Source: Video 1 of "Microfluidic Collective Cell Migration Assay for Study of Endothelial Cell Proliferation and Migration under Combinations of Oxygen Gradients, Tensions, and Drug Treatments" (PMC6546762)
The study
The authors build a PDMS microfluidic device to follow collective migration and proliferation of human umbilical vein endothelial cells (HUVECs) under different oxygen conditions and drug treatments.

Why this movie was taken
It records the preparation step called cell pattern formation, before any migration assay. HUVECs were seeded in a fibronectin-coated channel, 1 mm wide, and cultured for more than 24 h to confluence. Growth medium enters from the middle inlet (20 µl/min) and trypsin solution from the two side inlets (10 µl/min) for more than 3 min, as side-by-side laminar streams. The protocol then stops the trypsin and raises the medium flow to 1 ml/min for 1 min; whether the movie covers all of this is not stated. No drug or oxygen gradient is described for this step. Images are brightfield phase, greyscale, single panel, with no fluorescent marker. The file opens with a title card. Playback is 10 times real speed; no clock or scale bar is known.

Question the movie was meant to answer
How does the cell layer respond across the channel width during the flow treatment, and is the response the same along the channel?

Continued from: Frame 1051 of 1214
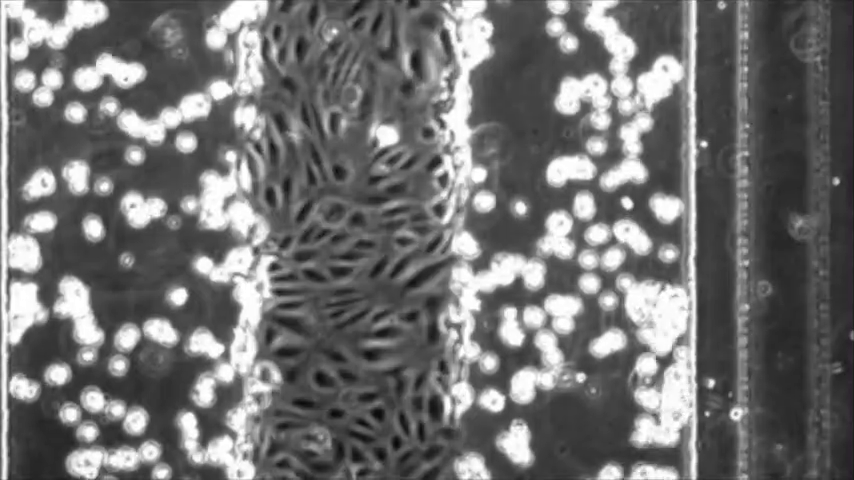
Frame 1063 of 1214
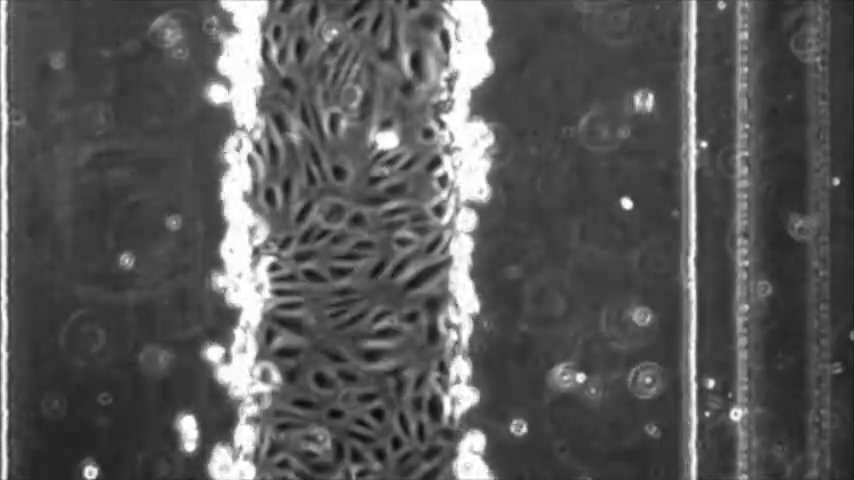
Strong flow now breaks the last holds of the trypsin-treated endothelial cells, sweeping both side bands almost clean within 12 frames after they resisted gentle flow for so long. The wall-side raft goes first, single cells and chains follow as lengthwise streaks, and most of the rest leave last, so this is probably the medium flush. Raising total flow from 40 µl/min to 1 ml/min would increase wall shear roughly 25-fold.

The central sheet keeps its width and cell arrangement, even as a large detached mass passes over it, so its adhesions remain strong enough to resist the drag. The experiment thus separates cells by adhesion: trypsin weakens the sides, then shear removes them.

Not every rounded cell leaves. One chain joined to the border swings in against it, and both borders gain a thicker row of rounded cells, probably held by uncut links to edge cells, perhaps with some captured from the flow. A few isolated bodies also remain.

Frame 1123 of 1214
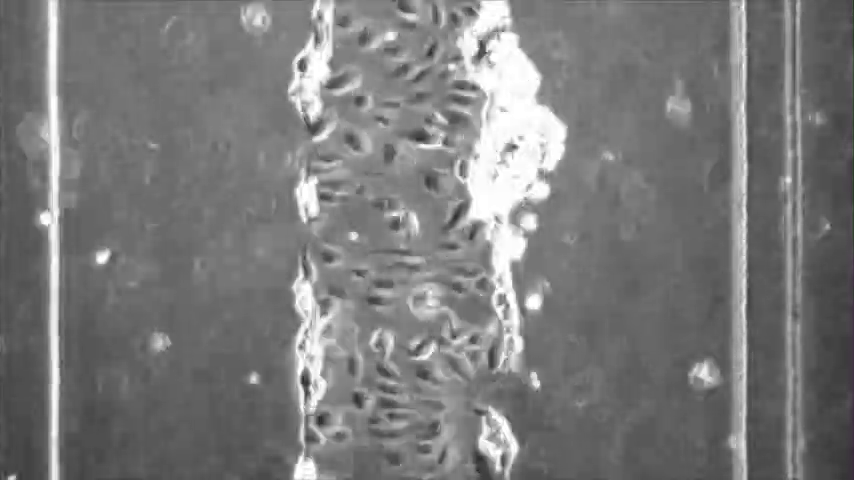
The strong flow now trims the endothelial sheet itself: as the thick rounded rows tear away in the first few frames, the spread strip here narrows from just under 30% to about 24% of the channel width. Each border row now sits roughly 15 to 30 µm farther in, where margin cells were still spread, so those cells have probably been pulled off or rolled back by the rounded neighbours linked to them. A small rounded cluster that had sat on the sheet goes too. Interior cells keep their exact arrangement, so adhesion under the medium stream still holds. The remaining chains then stay almost unchanged for some 35 frames, either because their links bear this shear or because the flow has eased.

The view then travels back upstream over cells seen before the flush. Side bands are bare there too, and much of the interior is recognisably the same, but the borders have changed. Beside the patch of oblique cells, a once continuous border now has a deep bite flanked by bright, folded-looking clumps. Farther upstream, a large rounded aggregate sits where only a thin row lay. It could be rolled-up margin or cells caught from the flow. Clearance therefore extends along the channel, but loss of the sheet's margin is patchy.

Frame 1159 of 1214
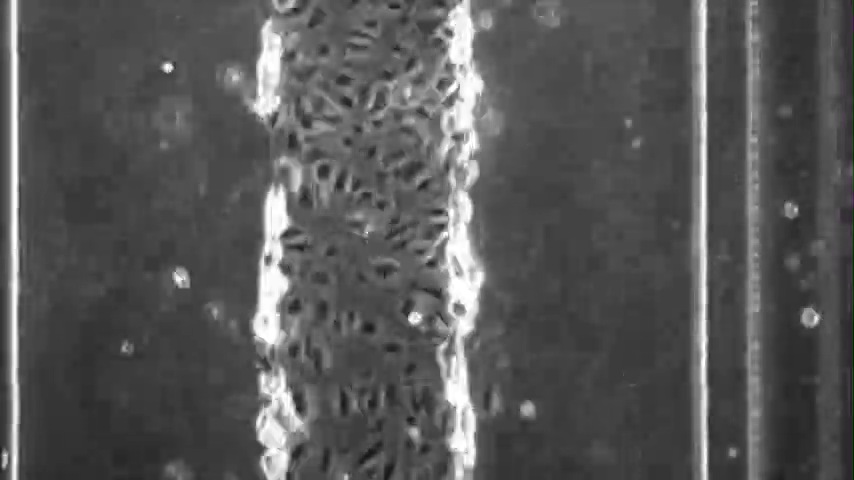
The endothelial sheet has lost cells at the inlet junction, where it was continuous before the flush. The view travels upstream past the starting place to the junction, then back. At the junction, the once unbroken strip is now islands of spread cells with bare gaps and ragged borders. Only about two-thirds of its former area still carries cells, and the surviving cells can be matched to the earlier visit, so thin seeding is not the cause. The loss fell between the two visits, and the flush is the likeliest cause. Faster flow where the streams converge, or weaker adhesion near the trypsin inlets, could explain why it is worst there; no cell is seen to detach.

Damage fades with distance. At the starting place, one border has been cut back but most interior cells remain. Farther downstream the interior is almost fully kept, and the strip, now about a quarter of the channel width instead of 30%, has lost mainly its margins. Sparse cells upstream therefore reflect partial loss as well as place.

Border chains of rounded cells thicken into nearly continuous rows on the way down. The large aggregate reappears in the same place, still attached, so it holds against whatever flow remains. Side bands stay bare except for scattered bodies.

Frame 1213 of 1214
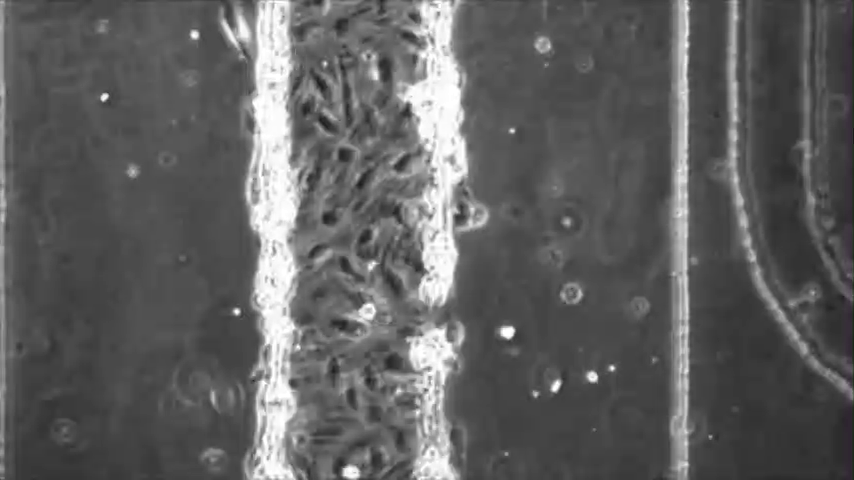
The endothelial pattern reaches the downstream stretch, but the spread cells occupy less of it. The view passes the place where the flush was watched and continues away from the inlet junction, beyond anything shown before treatment ended, until the flanking side channel curves away. The whole strip, with its rounded borders, stays near 30% of the channel width. The border rows thicken and join up, while the spread interior shrinks from about a quarter to about a fifth.

This is a real lengthwise difference, but its cause is open because these cells were not seen before the flush. Trypsin may have diffused inward farther downstream, just enough to round cells without freeing them. Cells washed from upstream could also have lodged on the borders, which fits the direction of flow, or links between border cells may be stronger here.

The rows look drawn out lengthwise, as drag might leave them, and a few slender cells still cling outside them. Interior cells here are larger and looser than in the crowded stretches just passed, yet remain spread, without the bare gaps found at the junction. In the final field, rounded cells and stray bodies hold their places, so remaining flow is weak or they are firmly stuck. Both side bands are largely bare, ready for migration, though the movie ends before any is seen.

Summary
Endothelial cells stay spread while integrins hold fibronectin and junctions join neighbours. Trypsin streams along both walls probably cut these links, so contractile cells round up while medium protects the middle. The movie shows no clock, so times are frames. At 121 the sheet spans the channel. By 262 side cells round and about half the width remains spread; by 403 nearly all side cells have rounded. The strip then shrinks more slowly, to two-fifths (403), just over one-third (544) and about one-third (685–826). Most rounded cells stay tethered, while wall-side groups slide off as rafts or catch on anchored cells (685–1051). Between 1051 and 1063 a much stronger flow, probably the medium flush, clears most side cells. It then tears away the thick border rows and part of the sheet's margin, leaving about a quarter of the width spread (1066–1123). Interior cells stay in place where the flush is watched, but the sheet at the inlet junction has broken into islands by 1138. No migration is seen.

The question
The movie answers the first part clearly. Cells near both walls round up and are later removed, while central cells remain attached in the field watched (121, 262, 403, 1051–1066). For the second part, the response to trypsin is uniform over the length viewed, but the response to the flush is not. Before the flush, a continuous strip fills about 30% of the width from near the junction to a place about 5 mm or more downstream, and slightly more at the junction (865–958). Rafts drifting away from the junction show the flow direction. Afterwards the same places can be recognised. The junction keeps cells on only about two-thirds of its former strip (877 against 1138), borders farther down have bites or aggregates (1117, 1123), and the crowded stretches lose mainly margin cells (946 against 1111). Still farther downstream, thick rounded rows flank a spread interior of only about a fifth of the width (1186–1213). Those cells were not seen before the flush, so downstream blurring of the trypsin boundary is possible but not established.

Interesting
Wall-side cells leave as joined rafts, and some links break where a few cells still grip (685, 946). Cohesion probably outlasts anchorage there; I am fairly confident of the behaviour, less of the cause. Staining VE-cadherin and integrins during trypsin treatment, or blocking VE-cadherin, would test it.

The flush costs the protected sheet some cells: margins almost everywhere compared, and whole patches at the junction (1066, 1117, 1138). I am confident of the loss, less of its cause, since the junction was not watched during the flush. Filming it at stepped flow rates would separate shear from late trypsin damage. Rounded rows survive and thicken downstream (1159–1213), as partly cut cells linked to the sheet or cells caught from upstream; labelling upstream cells would tell. In the paper's control migration movie, similar rows flank the strip at the start and spread cells later lie well outside them.

Strip narrowing slows although trypsin treatment appears to continue (262–826). This suggests a limit to effective enzyme, set by dilution or serum inhibition, with moderate confidence. Sheet-wide retraction is unlikely to explain the narrowing: interior cells move less than about 2 µm while edge cells shift inward by up to about 10 µm. In mammary epithelial sheets cut by trypsin, displacement reaches over a hundred microns from the edge [PMC3167843]. Mapping trypsin with a fluorescent substrate, using serum-free medium, or inhibiting myosin would test the limit.

